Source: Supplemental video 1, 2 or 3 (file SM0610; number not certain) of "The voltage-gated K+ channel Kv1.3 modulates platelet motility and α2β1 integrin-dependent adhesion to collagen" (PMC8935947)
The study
The authors compare platelets from wild-type C57BL/6 mice and from mice lacking Kv1.3 (Kv1.3-/-), testing aggregation, secretion, adhesion to collagen and other surfaces, movement and lifespan.

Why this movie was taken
It is one of the real-time recordings of washed mouse platelets meeting a coverslip coated with fibrillar collagen (100 µg/mL), without flow. The genotype in this file is not labelled: it may be wild type or Kv1.3-/-. Platelets were incubated with the membrane dye FM1-43 (5 µM) and recorded on a confocal microscope with a 60x oil lens; the frames shown are greyscale and look like transmitted light rather than dye fluorescence. Single panel, 86 frames. Platelets were exposed to collagen for 30 min; frame interval, clock and scale bar are not given. The larger round cells are not identified in the paper.

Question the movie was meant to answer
How do platelets move, change shape and interact with collagen fibres over time?

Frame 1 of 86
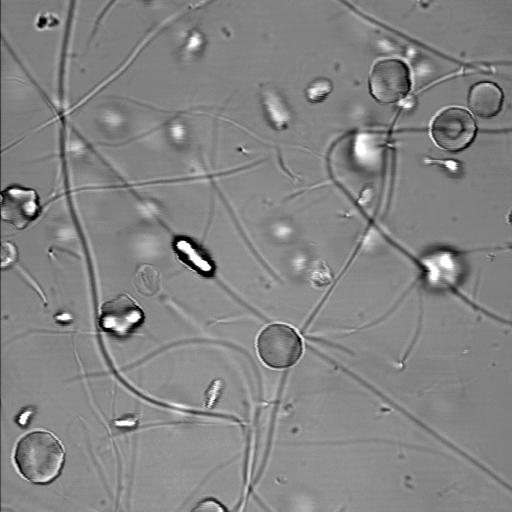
Washed mouse platelets are settling among fibrillar collagen, the matrix that a torn vessel wall exposes. From other work, platelets hold collagen through integrin α2β1 and signal through GPVI. Syk and PLCγ2 then raise cytosolic calcium, and actin remodelling turns the resting disc into a cell with filopodia and then a flat lamella. Kv1.3 carries potassium out and sets the negative resting potential, which favours calcium entry [PMC8437091], so the recordings ask whether contact, shape change and movement depend on it. This file's genotype is unknown, and without flow, cells arrive by settling and diffusion.

Contact has begun but the population is mixed. Fibres cross the coverslip as long, branching cables. Many platelets are still compact: some are blurred above the focal plane, and some are slim rods, probably discs seen edge-on, including two beside fibres in the close-up. One low-contrast oval with internal folds is probably a disc seen face-on, though a spread cell would look similar, and a tailed platelet near the round cells may have extended a process. A dark, two-lobed body already sits beside the thick fibre at the upper left; it could be platelets attached earlier or debris. The larger cells are probably leftover erythrocytes: one has a central dimple, others are smooth discs or knobbly, crenated-looking forms, and the thick rod lying along a fibre could be one on edge. A single frame cannot show which cells are firmly attached.

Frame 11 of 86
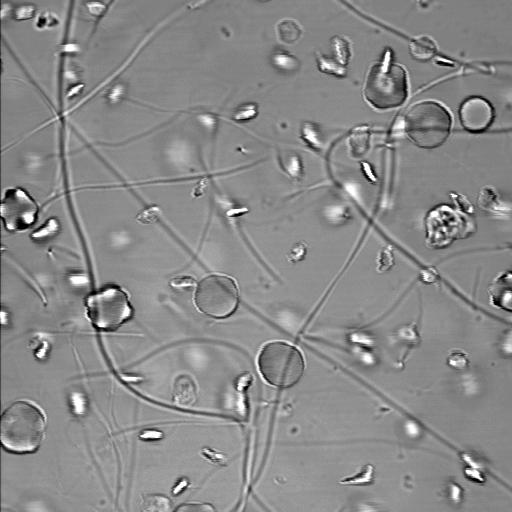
The platelets are in a delivery phase: many more now lie in the focal plane, but most are still searching, not attached. Slim and oval forms change place and orientation among the fibres, and the pale, flat-looking oval drifts off its site, as expected for discs tumbling by Brownian motion and weak fluid drift while receptor bonds remain few or short-lived. A pair stays close to the long fibre at the lower right, shifting slightly, so it may be held there; sustained spreading is not yet evident.

The thick rod tipped over into a smooth round disc, supporting an erythrocyte on edge. The dimpled erythrocyte lost its central dimple, through tilting or rounding up. A blurred large cell sank into focus beside the fibres, showing coarse internal granules and then an irregular, broader margin. It is probably a contaminating leukocyte beginning to spread, though a platelet clump is possible.

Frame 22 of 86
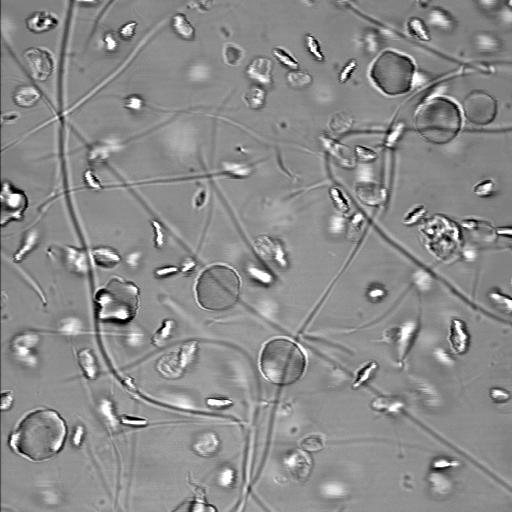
The platelets are still arriving faster than they attach, but one now shows clear capture. Left of centre, a platelet turns over beside a thin fibril from about frame 13, then stops as a dark spindle and stays fixed for the last four frames, probably through α2β1 or GPVI on fine collagen. Most others change place and flip between edge-on rod and face-on disc, so they remain loose and probably resting. Contact is mostly brief: the pair at the lower-right fibre has gone from its site, so that hold was not firm.

Retention is weaker elsewhere. A platelet repeatedly appears at the bend of the thick fibre, absent at one point but then present again, though different platelets may be taking turns. A spindle-shaped platelet near the left edge keeps its place on top of a fine collagen fibril; the thin 'tail' below it is that fibril, which was there in the first frame. Several platelets crowd the hooked fibre without visible spreading.

The granular cell stays put with a ragged margin but has not clearly spread further. The knobbly erythrocyte rocks and turns, so its changing outline is passive.

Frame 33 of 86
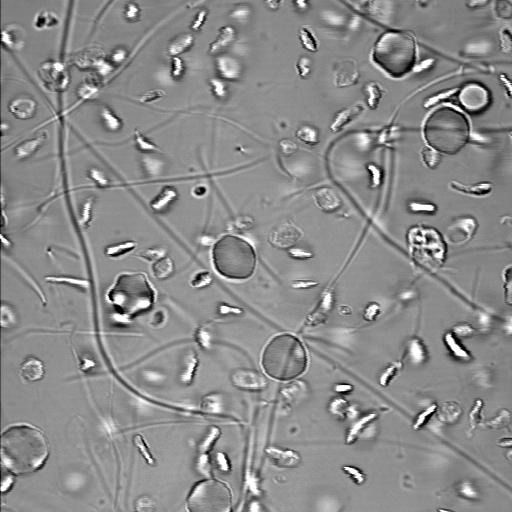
The platelets have entered a phase of selective capture: most still tumble freely between edge-on rod and face-on disc, but a few have stopped. The platelet held beside a thin fibril left of centre now changes shape: over about ten frames its dark spindle shortens by roughly 40% into a compact, darker oval. It stays in the new form for the last frames, so this is probably the disc-to-sphere change of an activated platelet, although a turn of the disc cannot be excluded. A second platelet settles beside the knobbly erythrocyte at about frame 27 and then rocks without leaving. Their arrest while neighbours move suggests bonds, probably α2β1 or GPVI on fine or out-of-focus collagen, or contact with the glass. Neither has formed a broad lamella.

The thick-fibre bend loses its occupant after intermittent visits, so my suggested capture there was transient or several platelets taking turns. The spindle near the left edge pivots across its fibril and then slides away toward the thick fibre, so that hold was also reversible.

The granular cell shifts toward the fibre and ends with a rounder outline, which weakens the idea that it is spreading. The knobbly erythrocyte's regular scallops support crenation.

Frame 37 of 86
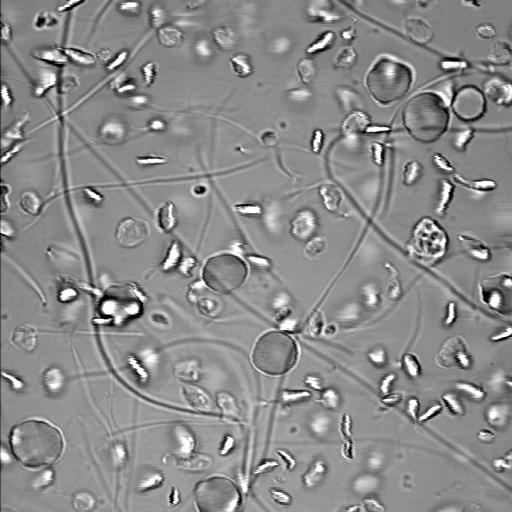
Firm capture still involves only a minority of platelets, but it is proving durable. The compact platelet left of centre has not moved or changed further. The one beside the knobbly erythrocyte stays put as that cell rocks away, so it is probably anchored to the substrate rather than to the red cell. The speckled, two-lobed body at the upper left is also fixed, but it has been there since the first frame, so it is not a new capture.

Some platelets may be held at a single point. The tailed one right of centre, below the round cells, keeps its site while folding and straightening, which suggests pivoting on a tether. Another, left of the central erythrocyte, creeps rightward with its thin tail following, so that tail is more likely part of the cell than a fixed fibril. Whether either tail is an actin-driven filopodium or a pulled membrane tether is unclear.

Platelets crowd the lower-right fibre, but their arrangement keeps changing, so this is not yet aggregation. Flat forms at the lower-left fibre also shift, arguing against stable spreading. The granular cell stays at its fibre while its outline and granules rearrange, consistent with a live, attached leukocyte.

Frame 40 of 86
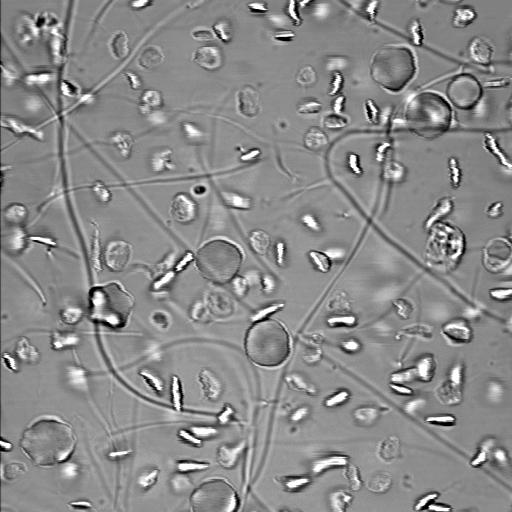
The platelets are still mostly exchanging at the collagen rather than accumulating. The crowd along the lower-right fibre disperses almost at once, so those contacts probably never matured into the strong α2β1- and GPVI-dependent adhesion that would hold them and start aggregation. The small compact cell left of centre and the one beside the knobbly erythrocyte keep their places without forming a lamella. Loose platelets now pass close around the fixed two-lobed body at upper left, too briefly to call a clump.

The tailed platelet below the round cells leaves its site, drawing into a long, wavy thread before appearing shorter. This corrects my fixed-tether reading: its anchor slipped or released, and the thread may be stretched membrane or two linked platelets.

The granular cell's body shifts steadily away from a granule-poor fringe that remains at the fibre, and the cell ends broader. This suggests a live leukocyte shape change, perhaps early crawling, though drift around an attachment could contribute.

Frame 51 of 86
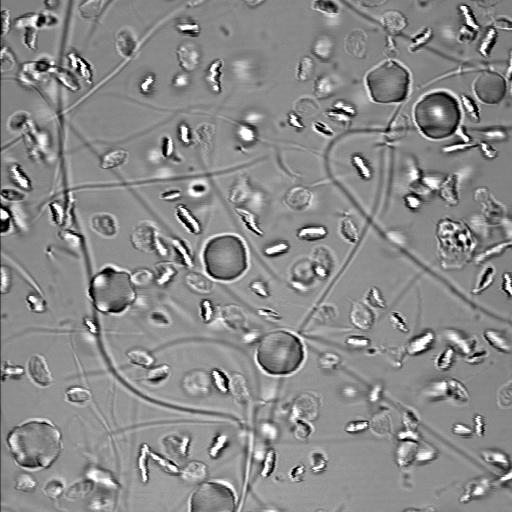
The platelets keep arriving, but collagen still retains few of them, so supply is not what limits adhesion. The lower thick fibre shows this best: several platelets lie along its end early on, then leave, and the curve ends almost bare although loose platelets surround it. Those contacts probably broke before α2β1 and GPVI binding became firm.

The exceptions persist and may be growing in number. The small platelet left of centre holds its place, and the one beside the crenated erythrocyte rocks between oval and spindle without travelling, as if tethered over a small area. On the nearby fibre another platelet keeps a dark foot in place while its body swings. In the upper right corner a speckled, disc-sized body lingers near one place while others pass. None has formed a lamella. Close groups are commoner, including one at the lower-right fibre, but crowding could explain them as well as aggregation.

The granular cell's body moves slowly farther from its fibre while its granules rearrange, which suits a motile leukocyte, though passive drift remains possible. The large lower-left erythrocyte, smooth at first, begins to show a notched rim, perhaps early crenation.

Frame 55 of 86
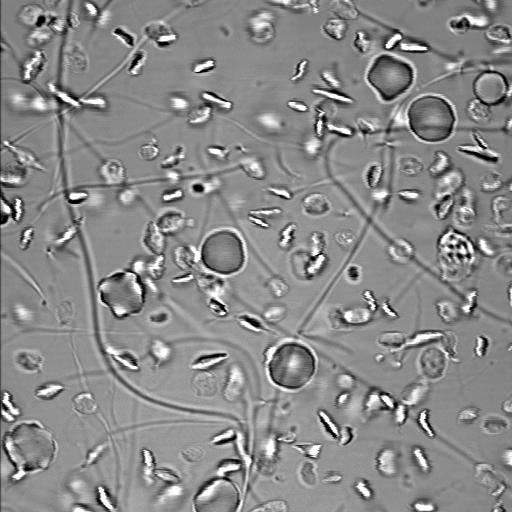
The platelets are still in fast turnover on the collagen, and touching a fibre rarely becomes adhesion. The long right-hand fibre, just past its crossing, shows this clearly: a platelet lies on it, then the site is empty, then it is occupied again. Successive visits by loose discs explain this better than one captured cell. The groups around the hooked fibre also break up and re-form in new arrangements, which argues for crowding rather than aggregation.

One more capture takes hold in the upper right corner: the speckled body that lingered there stops and darkens into a compact, two-lobed form. This repeats the rounding seen in the compact platelet left of centre, and probably reports activation of one platelet or a touching pair. That compact platelet and the rocking one beside the crenated erythrocyte remain in place. None of these builds a visible lamella, so signalling may be enough for rounding but not for spreading. A small dark body right of centre has held for too short a time to tell.

The granular cell keeps changing outline and rearranging its granules without clear net travel, so crawling is less likely than local reshaping. The angular upper-right erythrocyte keeps its corners as it turns, as it has since early in the recording, while the lower-left one shows clearer scallops.

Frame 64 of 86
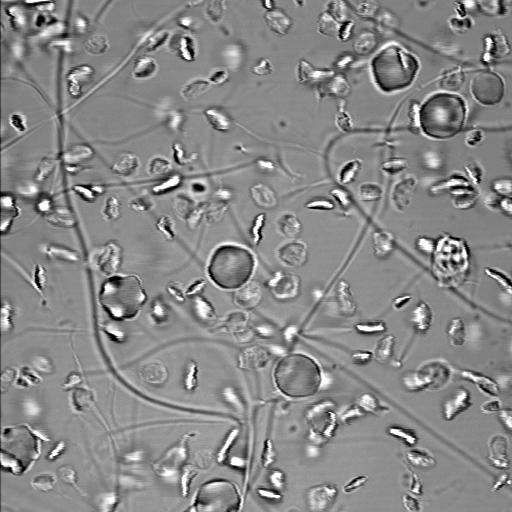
Some platelets now show signs of shape change, though few are firmly held. The dark, two-lobed body in the upper right corner stays fixed and compact throughout, so its capture has lasted. Tailed and angular forms stand out among the smooth discs. Near the lower fibres, one platelet changes from a slim rod to a broad, pointed body while its tail tip stays nearly in place, suggesting a body swinging and turning on a tether. A tailed form between the two central erythrocytes appears to reverse its tail direction, so it is probably tumbling. An angular, pointed group near the upper-right erythrocytes could be activated platelets clumping, but might be overlapping cells. These shapes would fit actin-driven processes after brief collagen signalling, though stretched membrane is also possible.

The compact platelet and the rocking one beside the crenated erythrocyte remain without visible lamellae. The dark body right of centre has left, so it was not durably captured. The granular cell reshapes without clear net travel. The lower-left erythrocyte is now plainly scalloped, consistent with crenation from the surface or medium. The angular upper-right one looks folded for a few frames, but it has shown similar folds before, so tilting explains that better.

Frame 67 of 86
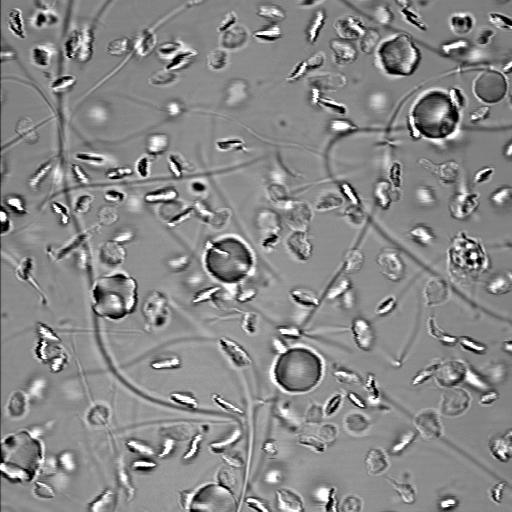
Platelet attachment now shows up mainly at single points, with the body still free to turn. At the left edge, a platelet flips between slim edge-on and round face-on forms on a fine fibril. The fibril and its knobbed end were there before any platelet arrived, so the apparent tail is collagen, and the cell is swivelling on it. Right of centre, another knob with a thin strand is likewise a fibril end present from the start; a dark, oval platelet nearby rocks in place.

A clearer candidate for shape change lies across the thick left fibre: an elongated platelet with thin extensions at both ends keeps one foot in place while its neighbours exchange. These could be actin-driven filopodia or pulled membrane.

The angular group near the upper-right erythrocytes breaks into separate forms, so it was probably overlap or a loose cluster, not a stable aggregate. The compact platelet and the two-lobed body in the upper right corner remain fixed and unspread. The crenated erythrocyte turns star-shaped, then lobed, as it rocks. The granular cell edges away from its fibre, rounder.

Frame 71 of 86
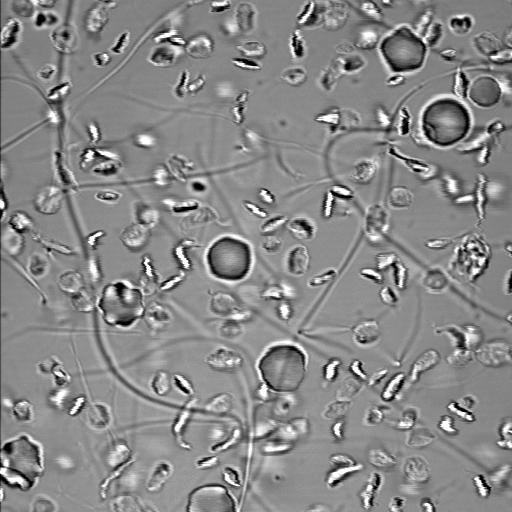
Collagen is now holding platelets at a few more points, still without visible lamellae. Below the hook of the lower fibre, a slender, crescent-shaped platelet keeps its place throughout while its neighbours exchange, and a round one stays on the fine fibrils to its left. Both are probably held by α2β1 or GPVI. Where fibres meet beside the large upper-right erythrocyte, a dark, slim platelet has just lodged. The compact platelet left of centre is unchanged, and so is the rocking one beside the crenated erythrocyte; the pale and tailed shapes around it are other platelets passing over it.

Along the lower thick fibre, a pale, tailed body gives way to a long, slim one crossing the fibre, possibly the same platelet turning edge-on. The two-ended platelet has left the left fibre, so it was not firmly anchored. At the left edge the swivelling platelet shows a round, face-on form close to the same fibril, probably still tethered.

The upper-right erythrocyte shows its five corners again, an outline it has had since early on. The lower-left one stays scalloped, so crenation is clear there but not shown to be spreading. The granular cell reshapes in place.

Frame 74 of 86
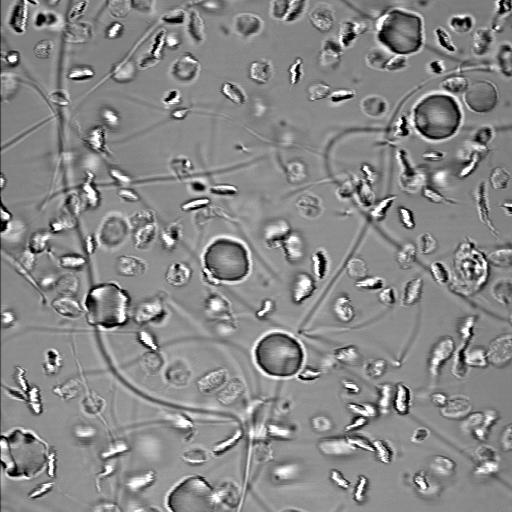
The platelets that collagen has caught are mostly held at one point and swivel there. The slim platelet crossing the lower thick fibre keeps its foot nearly in place while its body swings to one side and ends hooked, so this is probably one tethered cell. A tailed body between the two central erythrocytes also stays near its site as its tapered tail points sideways, then downward. A tail that moves like this is more likely part of the platelet than a fixed fibril, although it could be a filopodium or pulled membrane. The dark, slim platelet where fibres meet beside the upper-right erythrocyte also stays near its site.

The crescent below the hook broadens into an oval and becomes slender again, which fits a disc turning on its attachment, or brief replacement. A few α2β1 or GPVI bonds could hold cells this way without driving a lamella. The compact platelet remains unspread.

The lower central erythrocyte looks smooth and round, so any corners on it depend on how it is tilted. The granular cell reshapes in place.

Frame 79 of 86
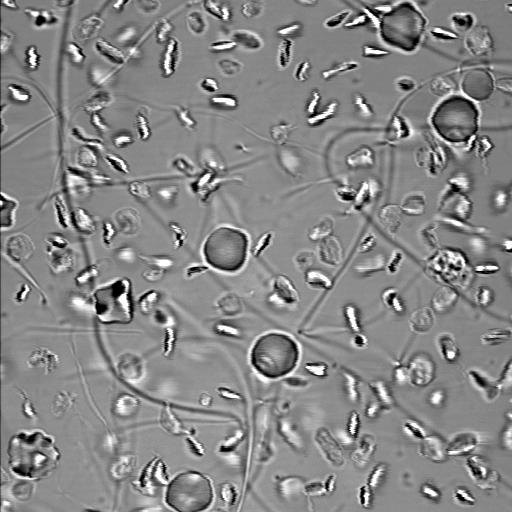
Platelets have gathered around an existing attachment, the closest this recording has come to platelet-platelet recruitment. The core is the compact platelet left of centre, held since early in the recording, together with an oval platelet tethered to the fibre just beside it, above the upper central erythrocyte. From about frame 75 slim platelets and a tailed one come up against them, ending as a tight group with a thin process pointing away. Released ADP and thromboxane, with fibrinogen bridging αIIbβ3, could recruit neighbours to a rounded, activated platelet this way, but they may also be loose cells overlapping, as earlier groups proved to be. None spreads a lamella, and most platelets elsewhere still exchange.

The granular cell moves back onto its fibre, then stays there, more compact. A nearby erythrocyte shifts the opposite way, so shared drift is unlikely; active movement, or recoil on an attachment, fits better. This revises my reading of reshaping in place.

The crenated erythrocyte turns from lobed to blocky, mostly by rotating, while the pentagonal one stays angular.

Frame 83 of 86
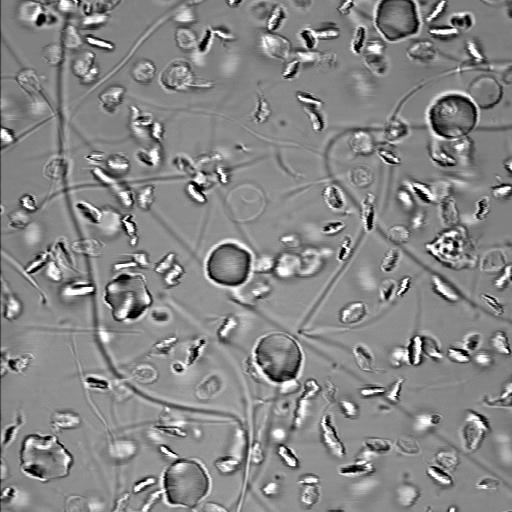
The platelets that gathered above the upper central erythrocyte did not build into a growing aggregate, but the group has not vanished either. Its two anchors, the compact dark platelet and the small oval, stay put, while bright, slim platelets lie across them and change from frame to frame. This turnover weakens my suggestion of recruitment: ADP and αIIbβ3 bridging should have locked the newcomers in. Elsewhere discs still exchange along the fibres without visible lamellae, so firm collagen adhesion remains rare.

A pale ring with an inner fold, close to erythrocyte size, drifts into focus above that same erythrocyte, dents and rounds up again. It is probably a flexible ghost, a red cell that lost its haemoglobin before it arrived. The smaller disc at the upper right also turns paler, more likely from a slight change of focus than from lysis.

The granular cell slips off its fibre again and becomes angular, with a pointed edge, consistent with active reshaping by a leukocyte that shifts back and forth rather than crawling away.

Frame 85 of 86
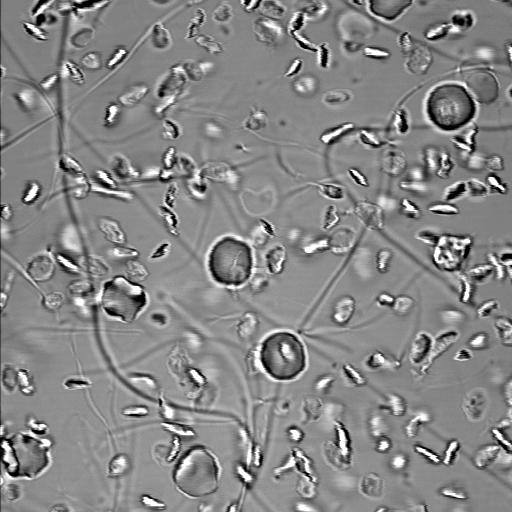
The platelets end this stretch as they have spent most of it, exchanging freely while a few stay fixed. Above the upper central erythrocyte, the compact dark platelet and the oval beside it keep their places; a slim platelet lies across the compact one and then moves off, which makes it look longer and then rounder. More platelets crowd that fibre by the end, but too recently to call it aggregation. The one beside the crenated erythrocyte still pivots without visible spreading, the slim one at the fibre meeting point beside the upper-right erythrocyte holds still, and the two-lobed body in the upper right corner remains in place. Persistent attachment without lamellae suggests incomplete activation, though with the genotype unknown this cannot be assigned to Kv1.3.

The pale ghost stays near its site while its membrane buckles into a deep notch, supporting a flexible, emptied red cell. The upper-right disc regains its grey interior, so its paling was a matter of focus or overlap.

The granular cell changes from pointed to rounder to boxy without clear travel, consistent with local leukocyte reshaping.

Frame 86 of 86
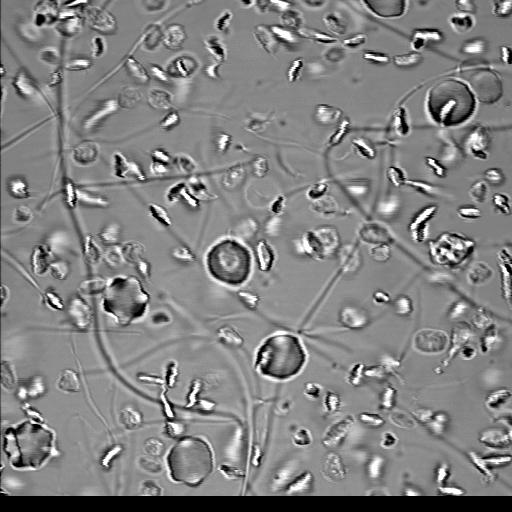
The platelets finish without building a carpet or thrombus on the collagen: most are still exchanging freely, and only scattered ones are held. Above the upper central erythrocyte, the compact platelet and its oval neighbour remain as the core of a small, hooked group, while the slim platelets around them have changed places again, so αIIbβ3 bridging probably has not locked them together. The small dark platelet beside the lobed erythrocyte keeps its place, compact as before.

A late candidate for filopodia sits on a fine fibril above the ghost. A platelet-sized body there goes from a round form to a low, spiky one, with thin processes radiating outward. These could be actin-driven, although fibrils beneath it or a second cell could mimic them; it has been at this site for only two frames, and no later frame can test this.

The granular cell rounds up and shows distinct lobes without clear travel, again fitting local leukocyte reshaping. The ghost stays in place but fades, probably by tilting or leaving focus. Overall, attachment exceeds spreading, but without a labelled genotype this cannot reveal Kv1.3's role.

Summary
Platelets normally grip exposed collagen through α2β1 and signal through GPVI; calcium then drives actin to push out filopodia and a lamella. Kv1.3 sets the resting potential and so favours calcium entry [PMC8437091]. No frame interval is given, so times are frame numbers.

At frame 1 few platelets lie in focus; by frames 74 to 86 they are crowded. Most never hold: discs tumble, touch collagen and leave, so capture, not supply, limits adhesion. One platelet left of centre is caught by about frame 19, shortens by roughly 40% into a compact, dark oval by frame 32, and is still there at frame 86. Others follow: beside the crenated erythrocyte from frame 27, in the upper right corner (compact by frame 54), and where fibres meet beside the upper-right erythrocyte from about frame 71. Some swivel on one point. From frame 75 neighbours gather at the first compact platelet, but they keep changing. No clear lamella or growing aggregate forms. A granular cell, probably a leukocyte, keeps reshaping near one fibre.

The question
The movie answers it partly. Movement is clearest: most platelets drift and tumble passively, with brief fibre visits (frames 40, 51 and 55), while a few are held, some rigidly and some pivoting. Shape change is seen best as lasting compaction after capture (frames 19 to 33 and 53 to 55), probably disc-to-sphere activation. Tailed forms (frames 64 to 74) and a spiky body (frame 86) could be filopodia, membrane tethers or overlap; some apparent tails are fibrils present from frame 1. Spreading and lasting aggregation are not shown. In a companion recording, dark, compact platelets pack onto the fibres in clusters: over a hundred stationary dark bodies by frame 80, against fewer than thirty here, red-cell parts included. The assay can therefore show strong capture, and this preparation gives little. In other work Kv1.3-null platelets adhere less to collagen under flow and make fewer filopodia [PMC8437091], which would fit, but neither file's genotype is labelled and this is one field each. Washing, coating and red-cell content could also differ.

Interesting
First, captured platelets round up and stay for tens of frames without spreading (19 to 86). They may have too few bonds, or too little GPVI and calcium signalling, to drive a lamella. I am confident of the attachment, moderately sure that the rounding is activation. Test: image calcium and F-actin, block α2β1 or GPVI, and add convulxin to check that these platelets can respond.

Second, the granular cell changes outline and shifts along or off its fibre, then back (frames 40, 79 and 83). This could be a leukocyte probing collagen; it might also release signals that affect nearby platelets. I am fairly confident it is a leukocyte, less that the motion is active. Test: Ly6G and nuclear staining, actin inhibition and leukocyte depletion.

Third, the erythrocyte at the lower left is nearly smooth at frames 1 and 37, notched from about frame 45 and scalloped at frames 64 to 86. Progressive crenation is likely, perhaps from medium, glass or dye. It is not shown to spread: the upper-right erythrocyte was angular by frame 4 and another was crenated from the start. If conditions drift, platelets may be affected too. Test: measure osmolarity and pH, omit FM1-43, and compare albumin-coated glass.

